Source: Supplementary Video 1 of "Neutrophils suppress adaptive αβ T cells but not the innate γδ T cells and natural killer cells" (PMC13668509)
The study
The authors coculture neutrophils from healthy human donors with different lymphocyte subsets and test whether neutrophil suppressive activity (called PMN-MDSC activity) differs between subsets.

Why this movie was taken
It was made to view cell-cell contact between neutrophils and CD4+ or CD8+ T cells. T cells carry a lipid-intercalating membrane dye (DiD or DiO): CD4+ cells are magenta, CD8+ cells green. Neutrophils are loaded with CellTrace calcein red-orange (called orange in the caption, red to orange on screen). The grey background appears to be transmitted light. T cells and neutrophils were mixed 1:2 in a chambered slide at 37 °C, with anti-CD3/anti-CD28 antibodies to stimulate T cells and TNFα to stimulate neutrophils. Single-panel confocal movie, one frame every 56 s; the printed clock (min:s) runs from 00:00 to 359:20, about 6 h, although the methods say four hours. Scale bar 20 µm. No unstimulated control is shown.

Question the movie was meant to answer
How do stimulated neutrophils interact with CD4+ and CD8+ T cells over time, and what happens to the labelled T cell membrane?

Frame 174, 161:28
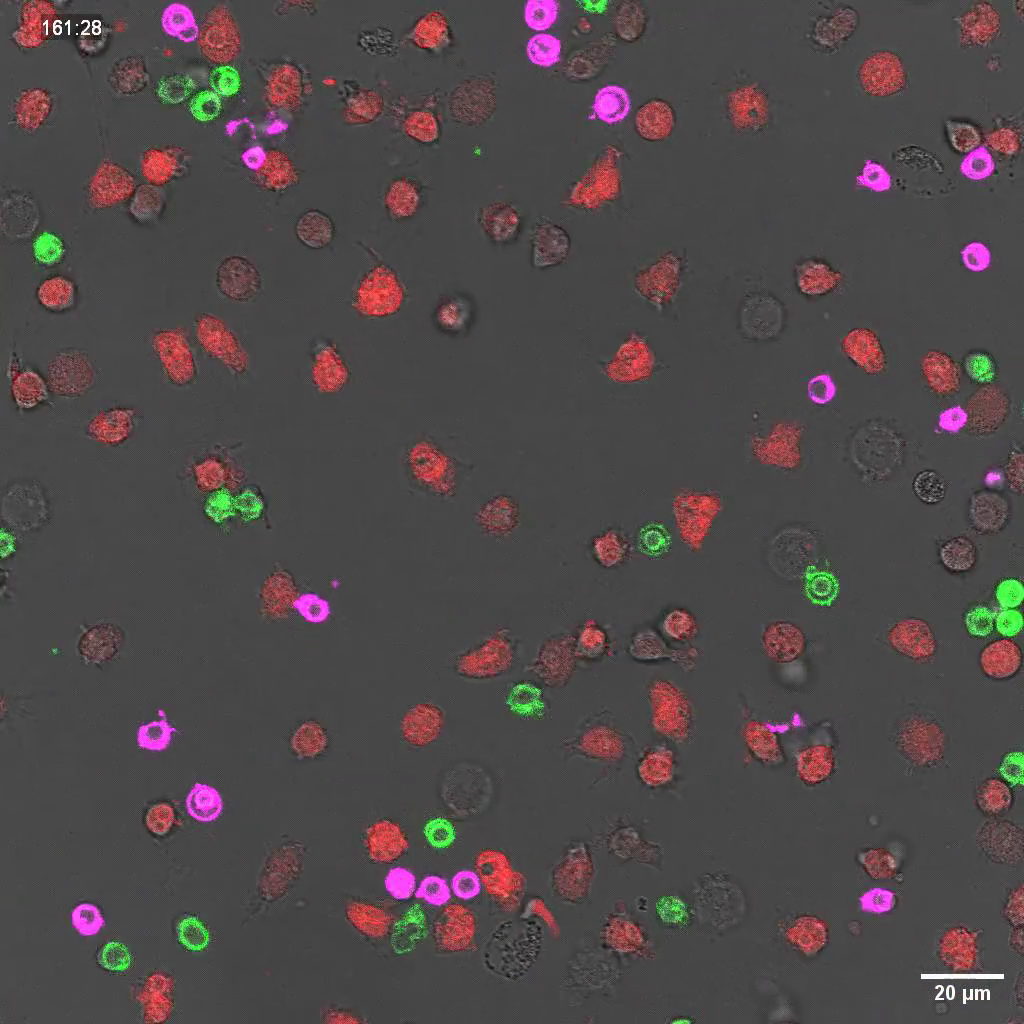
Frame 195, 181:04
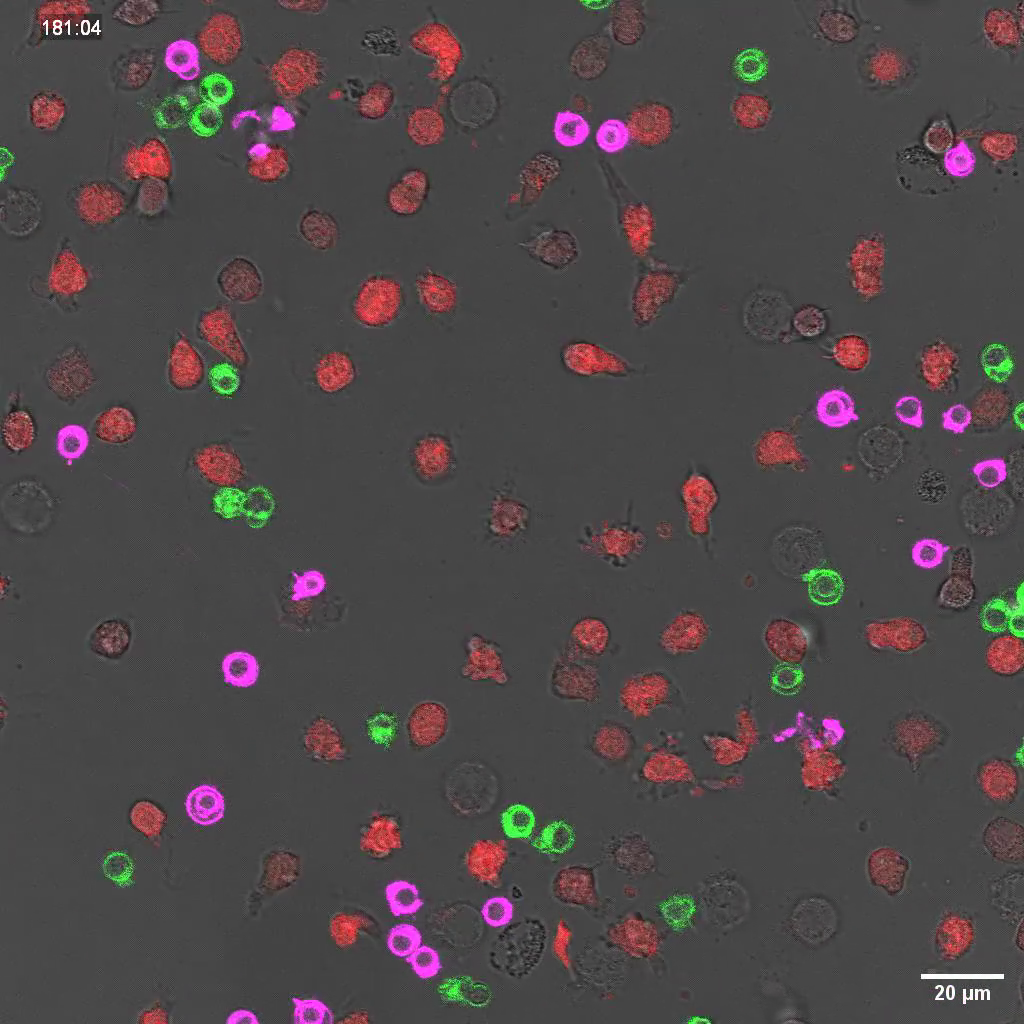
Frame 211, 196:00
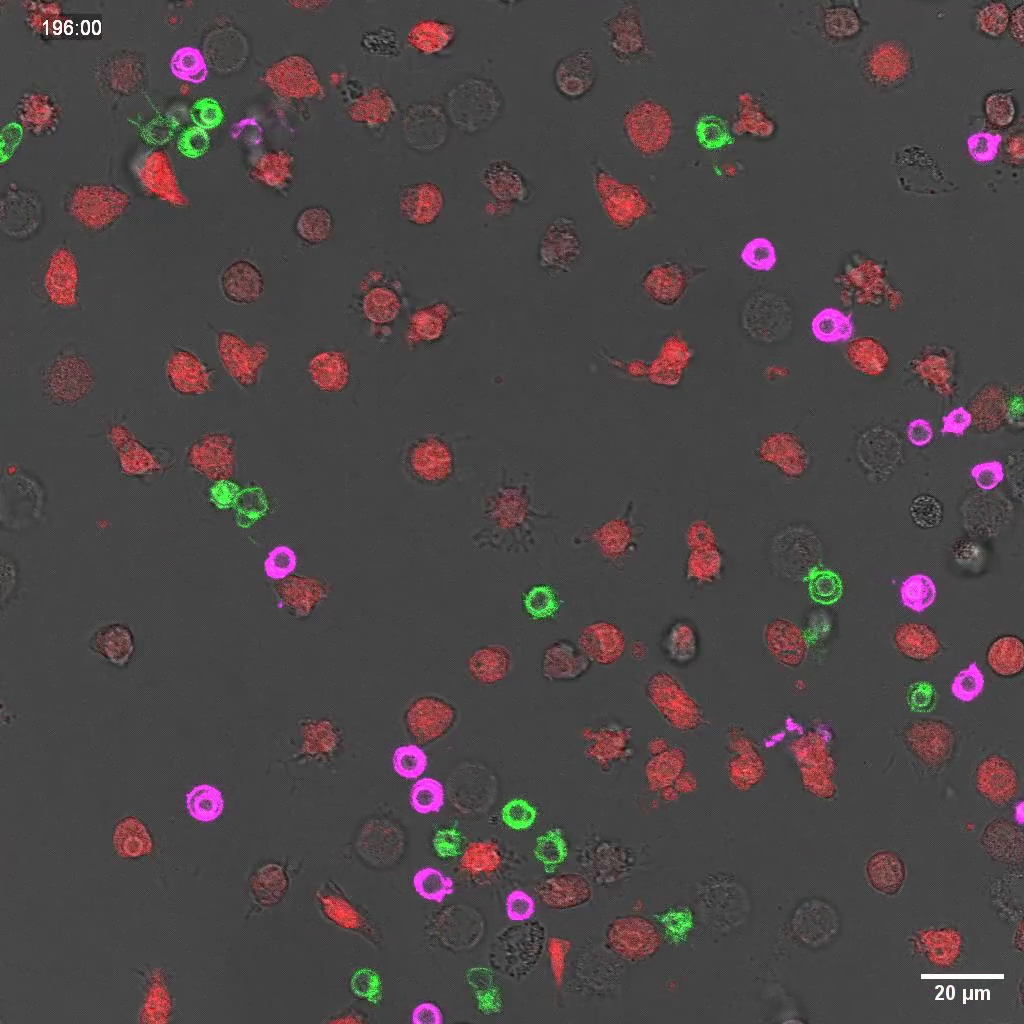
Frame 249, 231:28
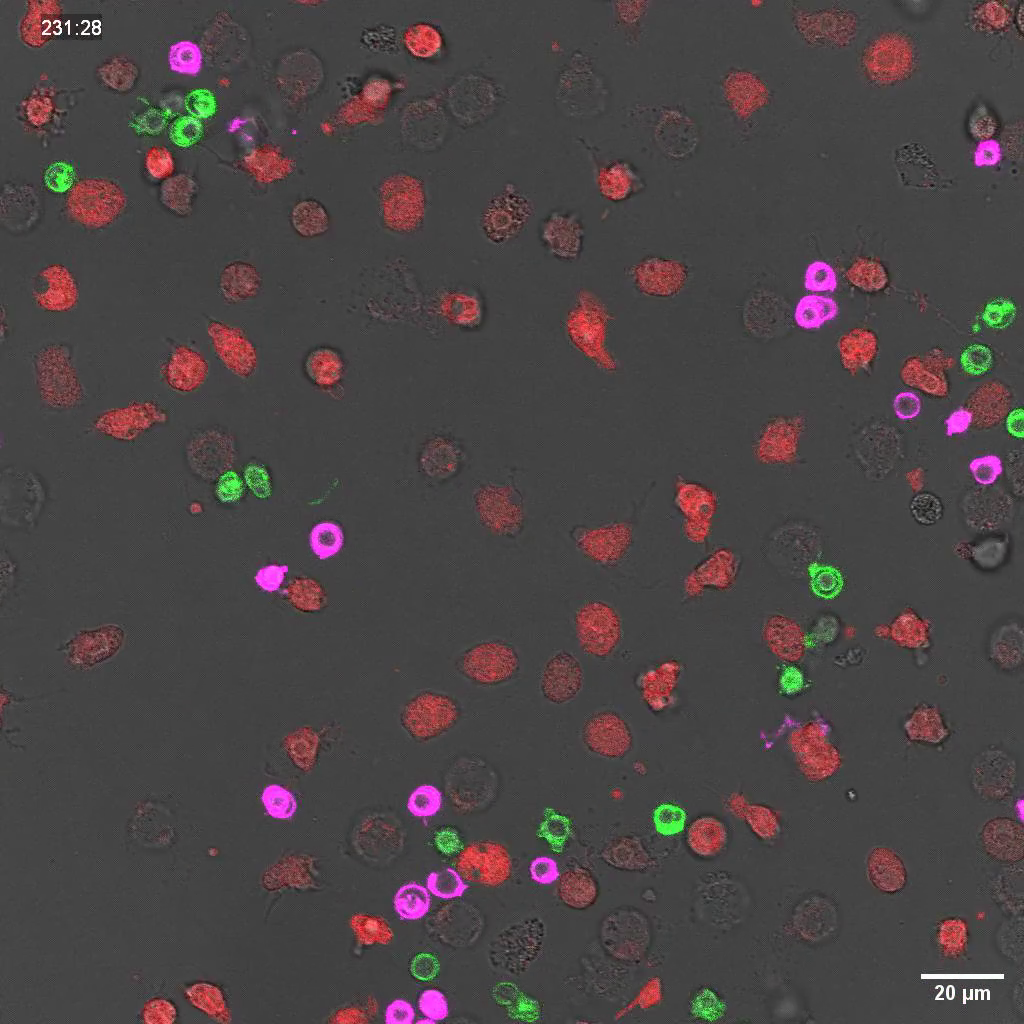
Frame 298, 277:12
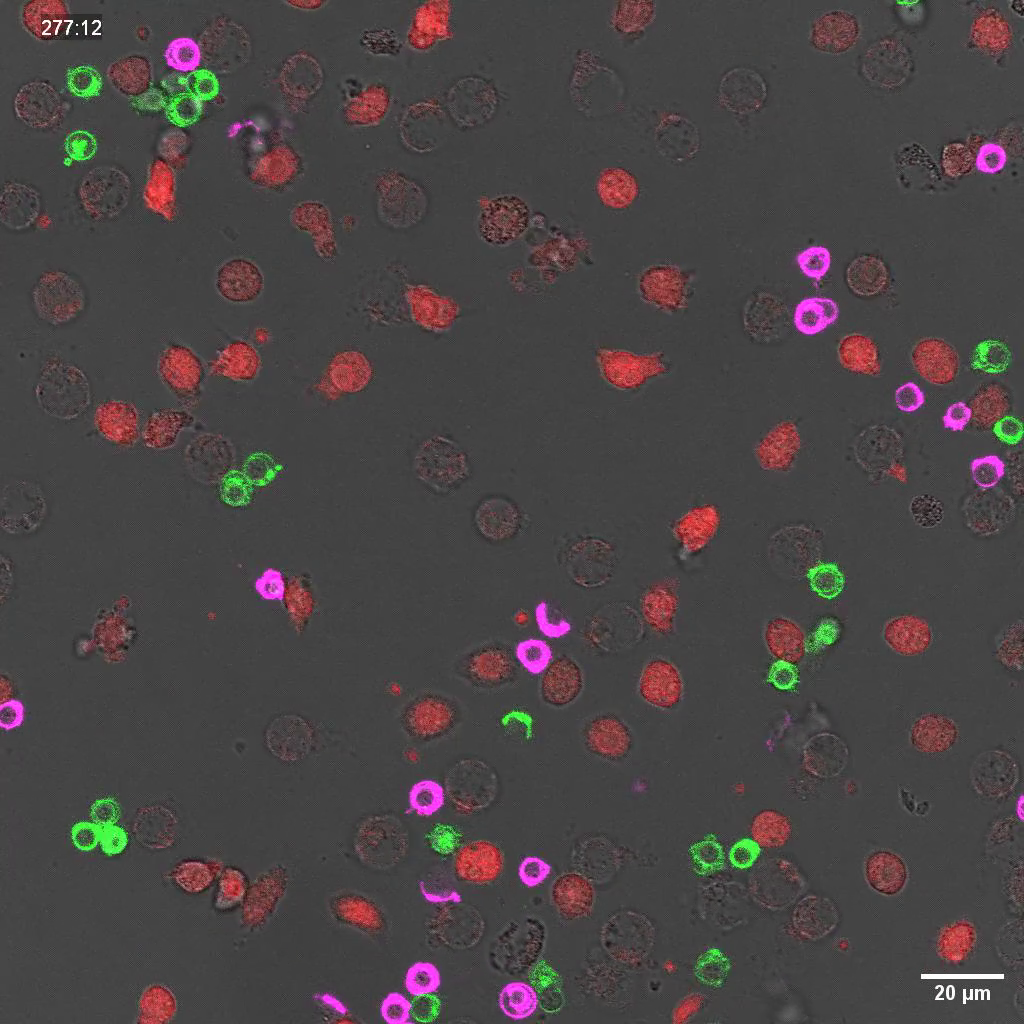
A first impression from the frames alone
A neutrophil carries a CD4+ DiD speck for about 80 min after the adjacent cluster loses most of its visible DiD. Seen, as recorded in the notes: the cluster's DiD area drops sharply at 181-187 min beside a neutrophil that had rested there for over an hour; a DiD speck is then at or within that neutrophil's outline in many frames to about 264 min and shifts with the cell. The neutrophil later turns pale. Known: neutrophils can acquire T cell membrane by trogocytosis. Inference: uptake of a bitten or shed fragment, possibly released again when the neutrophil ruptures. The bite itself is not seen, and much of the cluster's loss may be lifting out of focus.

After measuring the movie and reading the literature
Dye speck seen intermittently in one neutrophil
After a clump of labelled CD4+ T cells drops out of view, apparently mostly because cells are lifted out of focus, a tiny dot of their membrane dye shows up in 16 of 90 frames within one neighbouring neutrophil, which fits the membrane nibbling the authors already report but does not show a bite.

What the movie cannot test comes first: there is one optical plane, no surface marker, no T cell protein and no control movie, so uptake and biting are untested. The one test of carriage that could be run, co-movement with the cell, was weak in x and absent in y.

A neutrophil rests against a clump of DiD-labelled CD4+ T cells from about frame 111. Between frames 194 and 198 the clump loses most of its visible dye, from a median of 1306 px to 256 px, and does not recover. As the lower T cell vanishes, the neutrophil spreads at its position and a blurred grey sphere stays with faint dye haze. The same window had collapsed and recovered earlier, and dye elsewhere in the field also fell. I infer that cells left the focal slice; permanent loss of some dye is not excluded.

The speck is genuine signal in this one neutrophil. Bright dye occurs in 16.8% of its detections after frame 197, 3.2% earlier, 0.4% in neutrophils away from DiD cells, and 2.7% of cell-free discs beside the cluster, mostly cluster edge. It is not continuous: 16 of 90 frames between 204 and 284, with gaps of up to 19 frames. Its bearing drifts round the cell (Spearman -0.77, n=16), but this falls to -0.66 without the first two frames and is absent in the last nine. Against a nearby DiD spot it moved about 4 µm, which argues against a fragment stuck to glass, provided that spot is itself fixed.

The best reading, about 60%, is a small T cell membrane fragment on or in the neutrophil, crossed now and then by the slice. A shed fragment picked up, several fragments, or one lying just above or below the cell remain open. Of 148 tracked neutrophils, 6 had three or more speck frames and 132 none; one other, isolated, shows a similar spot in 16 frames. Release at rupture is not supported: last clear at frame 284, rupture at 304-307.

The source paper captions this movie as trogocytosis and reports uptake by imaging flow cytometry; Figure 2A could not be opened, and its five supplementary figures show no dye transfer. Transfer of CD4+ T cell membrane to human neutrophils is known. What remains is one intermittent example of a reported process, and the caution that the conspicuous loss of T cell dye here is probably mainly a focus effect.

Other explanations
1. Pre-shed fragment picked up, rather than bitten off: a sub-case that the movie cannot separate from a bite. DiD flecks lie around the cluster before and after 196. Perhaps as likely as a true bite.
2. Fragment under the cell on glass, or above it, about 22%. For: intermittent; in 265, 273 and 277 bright when the neutrophil footprint is largest, though correlation with area is only 0.44; no co-movement in y. Against: about 4 µm shift against an outside DiD spot, itself possibly mobile.
3. Several passing fragments, about 15%. For: long gaps, single-frame flashes at 220 and 225, drift that depends partly on frames 204 and 210. Against: cell-free discs near the cluster give 2.7%, mostly cluster edge.
4. Compression or calcein noise: below 1% for bright frames (0.4% in distant neutrophils).
5. Cluster loss caused by one bite: under 5%; the speck is a few pixels wide against about 1000 px lost, and a grey body with haze remains. Lack of recovery is the point in its favour.
6. Release on rupture: not supported; last above threshold about 19 min before rupture.

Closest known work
Nearest: PMC4892539 (opened, passages): human neutrophils acquire PKH-26 membrane and CD4 from autologous CD4+ T cells after 1 h, by flow and confocal of fixed cells; same transfer, no time-lapse in the passages read.
PMC13668509 (opened, source): same movie and process.
PMC3777198 (opened, passages): antibody and Fc gamma receptor transfer of CD8 from T cells to neutrophils, surface level low by 2 h; relevant because anti-CD3/CD28 is present here; flow cytometry, CD8 not CD4.
PMC10228723 (opened, passages): same group; restates CD11b/CD18-dependent trogocytosis; studies macrophage clearance.
PMC6749034 (opened, passages): same group's assay; suppression facilitated by trogocytosis.
Left as new: only a single-cell, intermittent live example, n=1.

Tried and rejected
Registration on static T cell windows and a debris patch was unreliable (shifts at search limits, template scores mostly below 0.3), so motion rests on the neutrophil centroid and one nearby DiD spot. A 4-frame focus cycle was not established (lag-4 autocorrelation 0.18, 0.05, -0.03). Brightness of speck and outside spot did not covary (0.14). The co-movement test was weak or negative. The neutrophil mask merges with a neighbour in frame 288. The detector has only 5 detections after 300, so absence after rupture is by eye. Flags on the neutrophil near (292,88) looked like cluster dye at its edge. Of the other flagged tracks, only the isolated one was inspected closely.

